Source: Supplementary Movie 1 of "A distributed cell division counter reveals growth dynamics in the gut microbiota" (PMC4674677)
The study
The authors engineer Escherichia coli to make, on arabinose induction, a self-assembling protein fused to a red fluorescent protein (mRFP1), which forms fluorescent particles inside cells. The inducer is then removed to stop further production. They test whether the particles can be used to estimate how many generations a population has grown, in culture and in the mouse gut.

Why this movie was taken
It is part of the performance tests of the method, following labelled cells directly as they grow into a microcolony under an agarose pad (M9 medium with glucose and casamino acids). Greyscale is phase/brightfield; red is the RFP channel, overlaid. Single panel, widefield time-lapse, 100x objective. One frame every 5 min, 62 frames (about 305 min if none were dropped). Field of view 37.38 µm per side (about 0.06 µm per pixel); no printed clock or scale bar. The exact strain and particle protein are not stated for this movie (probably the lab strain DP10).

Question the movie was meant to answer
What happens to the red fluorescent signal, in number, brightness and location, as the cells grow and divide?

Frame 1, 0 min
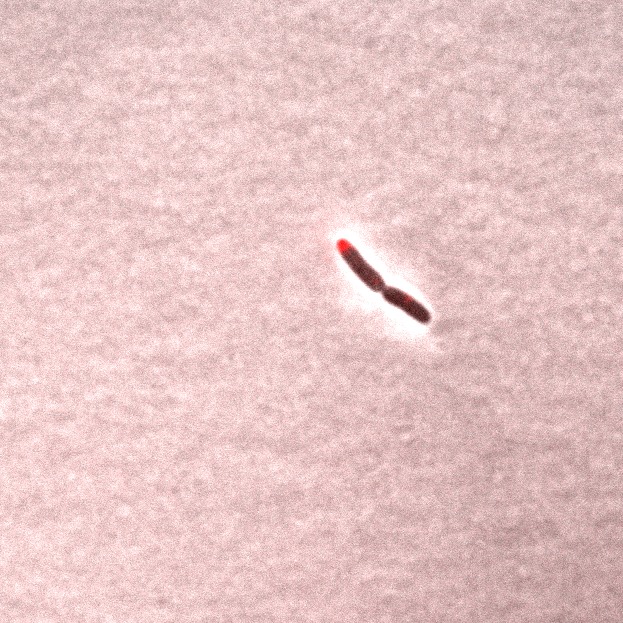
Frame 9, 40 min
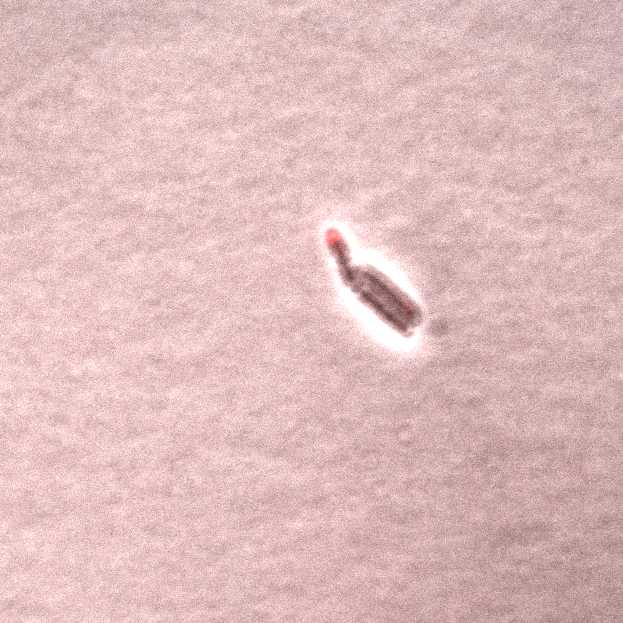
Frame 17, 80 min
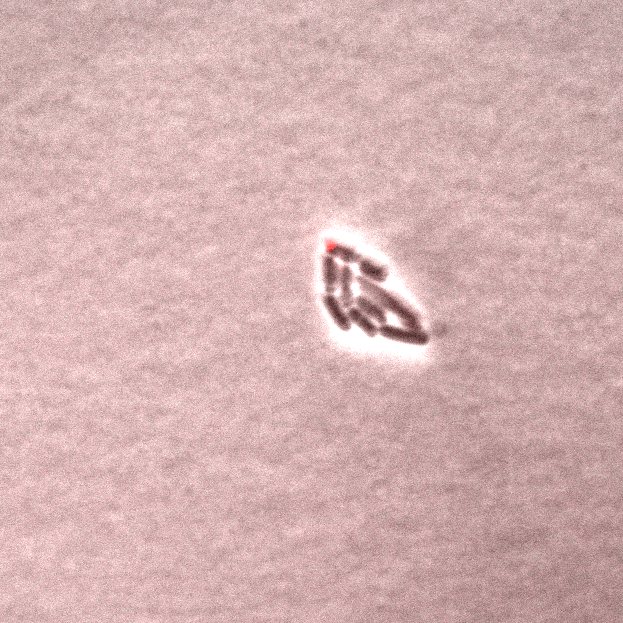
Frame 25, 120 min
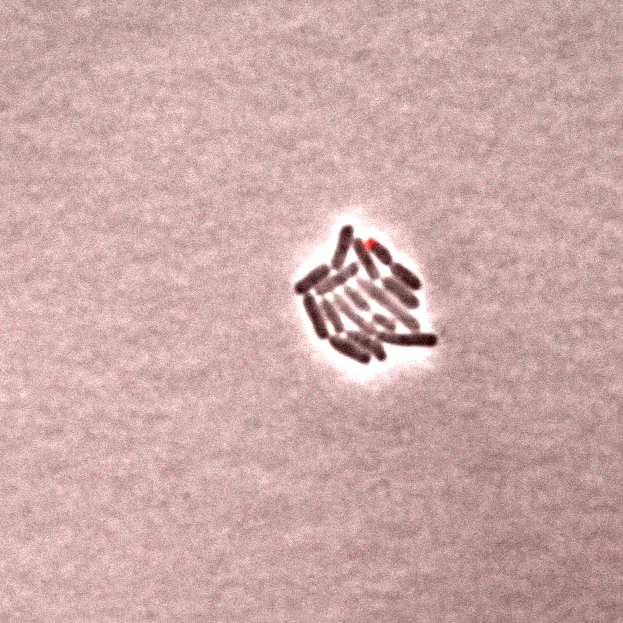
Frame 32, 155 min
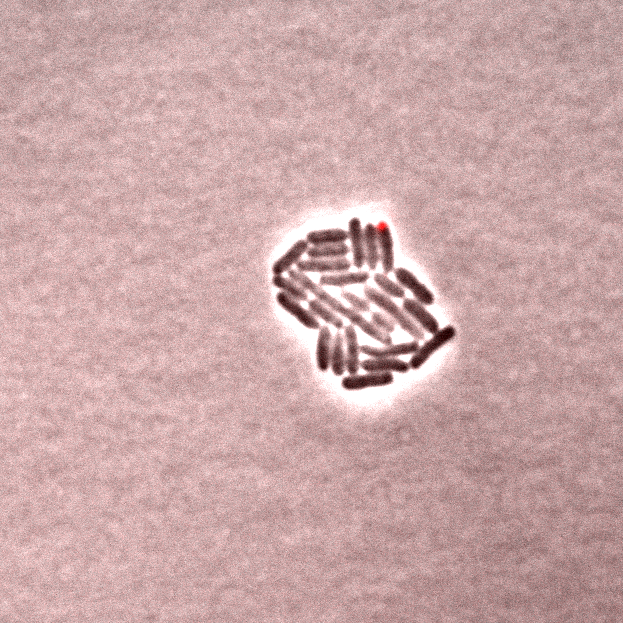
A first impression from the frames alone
The carrier's division cycle lengthens over successive generations before it arrests. Seen: divisions near 25, 55, 80, 115 and 170 min give intervals of about 30, 25, 35 and 55 min, followed by at least 135 min with no division or visible elongation. Established: old-pole, aggregate-bearing E. coli have been reported to grow more slowly in some studies. Inference: this could be old-pole ageing, a particle cost that appears as the cell gets smaller, or local stress. If particle carriers systematically slow, dilution of the labelled fraction would overestimate the carriers' own generations, and the particle would not be a neutral mark. This is one lineage, and particle-free cells nearby also stall.

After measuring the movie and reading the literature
Particle-bearing cell stops, and so do its relatives
In this one colony the bacterium that keeps the red particle divides more and more slowly and then stops, but its last three particle-free daughters and a particle-free neighbour also stop or burst, so the movie does not show that the particle or old-pole age is the cause.

What cannot be tested comes first: there is one carrier, in one colony, with no other movie, no identifiable particle-free old-pole control and no damage marker. What happens can be described; why cannot be settled.

The first reader's observation holds. One bright particle stays at the old pole of one cell, which divides near 25, 48, 78, 118 and 170-185 min. The four intervals are about 25, 30, 40 and 50 min, and no division follows to 305 min. Elongation slows too: the length-doubling time goes from about 36 to 55 to roughly 950 min. The colony slows only mildly over the same time, from 38 to 45-55 min, and a particle-free rod on the same edge elongates with a doubling time of about 43 min. That rod also has long division intervals, so long intervals alone are not peculiar to the carrier; the near-complete stop in elongation is the firmer finding.

The carrier does not fail alone. Three of three particle-free daughters born to it from 75 min on never divide. The first elongates slowly, stops at about 120 min, some 45 min before the carrier's last division, and swells. The second constricts, remains an unseparated dumbbell and becomes a pale ghost between 185 and 190 min. The third stops at 36 pixels and fades. A particle-free neighbour outside this branch also fails to divide for 165 min. So five of five cells followed at this place stop, four of them without a visible particle. Neither the particle nor old-pole age is needed for stopping, though either may contribute in the carrier.

Two explanations remain. One is a defect inherited in the branch: the laboratory strain is listed as recA1, and repair-deficient cells can shed a non-dividing daughter at successive divisions (PMC5862497). This is inference, and the failing neighbour speaks against a defect confined to the branch. The other is local stress at the notch in the colony edge. Against it, the fast-growing rod lies beside the first failed daughter, which stopped before the lysis. Kinship and position cannot be separated here.

The paper does not report this. It uses the movies to count particles and judges fitness from bulk growth curves (Fig. 3). A carrier that stops dividing still counts as one labelled cell, so the dilution estimate is not obviously endangered. Old-pole slowing and occasional arrest were published in 2005 (PMC546039), and dependence on relative aggregate size more recently (PMC12802146). The event is real and unreported, but of a familiar kind.

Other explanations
1. Local stress at the notch in the colony edge (about 30%). For: 5 of 5 cells followed there (carrier, E, D, F, left neighbour) stop; nothing separates place from kinship. Against: the rod, which reaches E's end by 165 min, doubles in about 43 min; E stops at about 120 min, before the notch is obvious and before D's lysis; non-growing cells could themselves create the notch.
2. Old-pole ageing and/or particle cost, the reader's reading (about 18%). For: interval and elongation both worsen over successive old-pole generations (4 intervals, 1 lineage); old-pole slowing and arrest are known. Against: 3 of 3 later new-pole, particle-free daughters fail, E first; E and D elongate more slowly (68, 83 min) than the carrier did (36, 55 min) in overlapping or adjacent periods; published sister difference averages 2.2%. It could add to another cause.
3. Light toxicity as sole cause (about 5%). For: the colony slows mildly late (45 to 55 min). Against: the whole field is exposed and the colony keeps growing; green light is largely tolerated by E. coli (PMC7193368). Exposure settings were not examined.
4. Measurement error (about 2%). Outlines inspected; the same method sees the rod grow.

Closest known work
Nearest, opened in passages: PMC546039 (Stewart 2005). Same: old-pole cells in E. coli microcolonies on pads grow more slowly, and 16 cells that ceased growth were biased to old-pole histories. Differs: effect of 2.2% between sisters, no synthetic particle. What is left as new: one carrier of a synthetic particle arresting together with 3 of 3 later new-pole daughters.
PMC12802146 (opened in passages): aggregate size relative to the cell, rather than presence, tracks slower elongation; natural aggregates, mother machine, stable growth rather than arrest.
PMC5862497 (opened in passages): recA/recB-type mutants shed non-dividing daughters in successive generations; DNA loci marked, no particle. Same pedigree shape only.
PMC7193368 (opened in passages): blue/violet light arrests E. coli, green mostly tolerated.
PMC3636022, PMC6147132 (opened in passages): polar location and minicell shedding of aggregates; neither describes this.
PMC6792439, PMC11578582 (abstracts only). Lindner 2008 (PMC2268587) was not in the open collection and was not read.

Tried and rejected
Second founding cell's old pole as particle-free control: cells slide past one another at 20-85 min and pole identity of the edge rod could not be settled. Two colony-area masks failed; an edge-gradient outline was used. Automatic outlines of the left neighbour, and of the rod at 155, 165 and after 170 min, were wrong and not used; the neighbour was read by eye instead. A census of other edge cells was attempted from frames 26-40: the colony visibly gains many cells away from the notch, but individual fates could not be counted reliably. Brightness of the particle was dropped because it is clipped and changes with focus. My first version said E grew normally before stopping and treated the failure as confined to the branch; a check contradicts both.

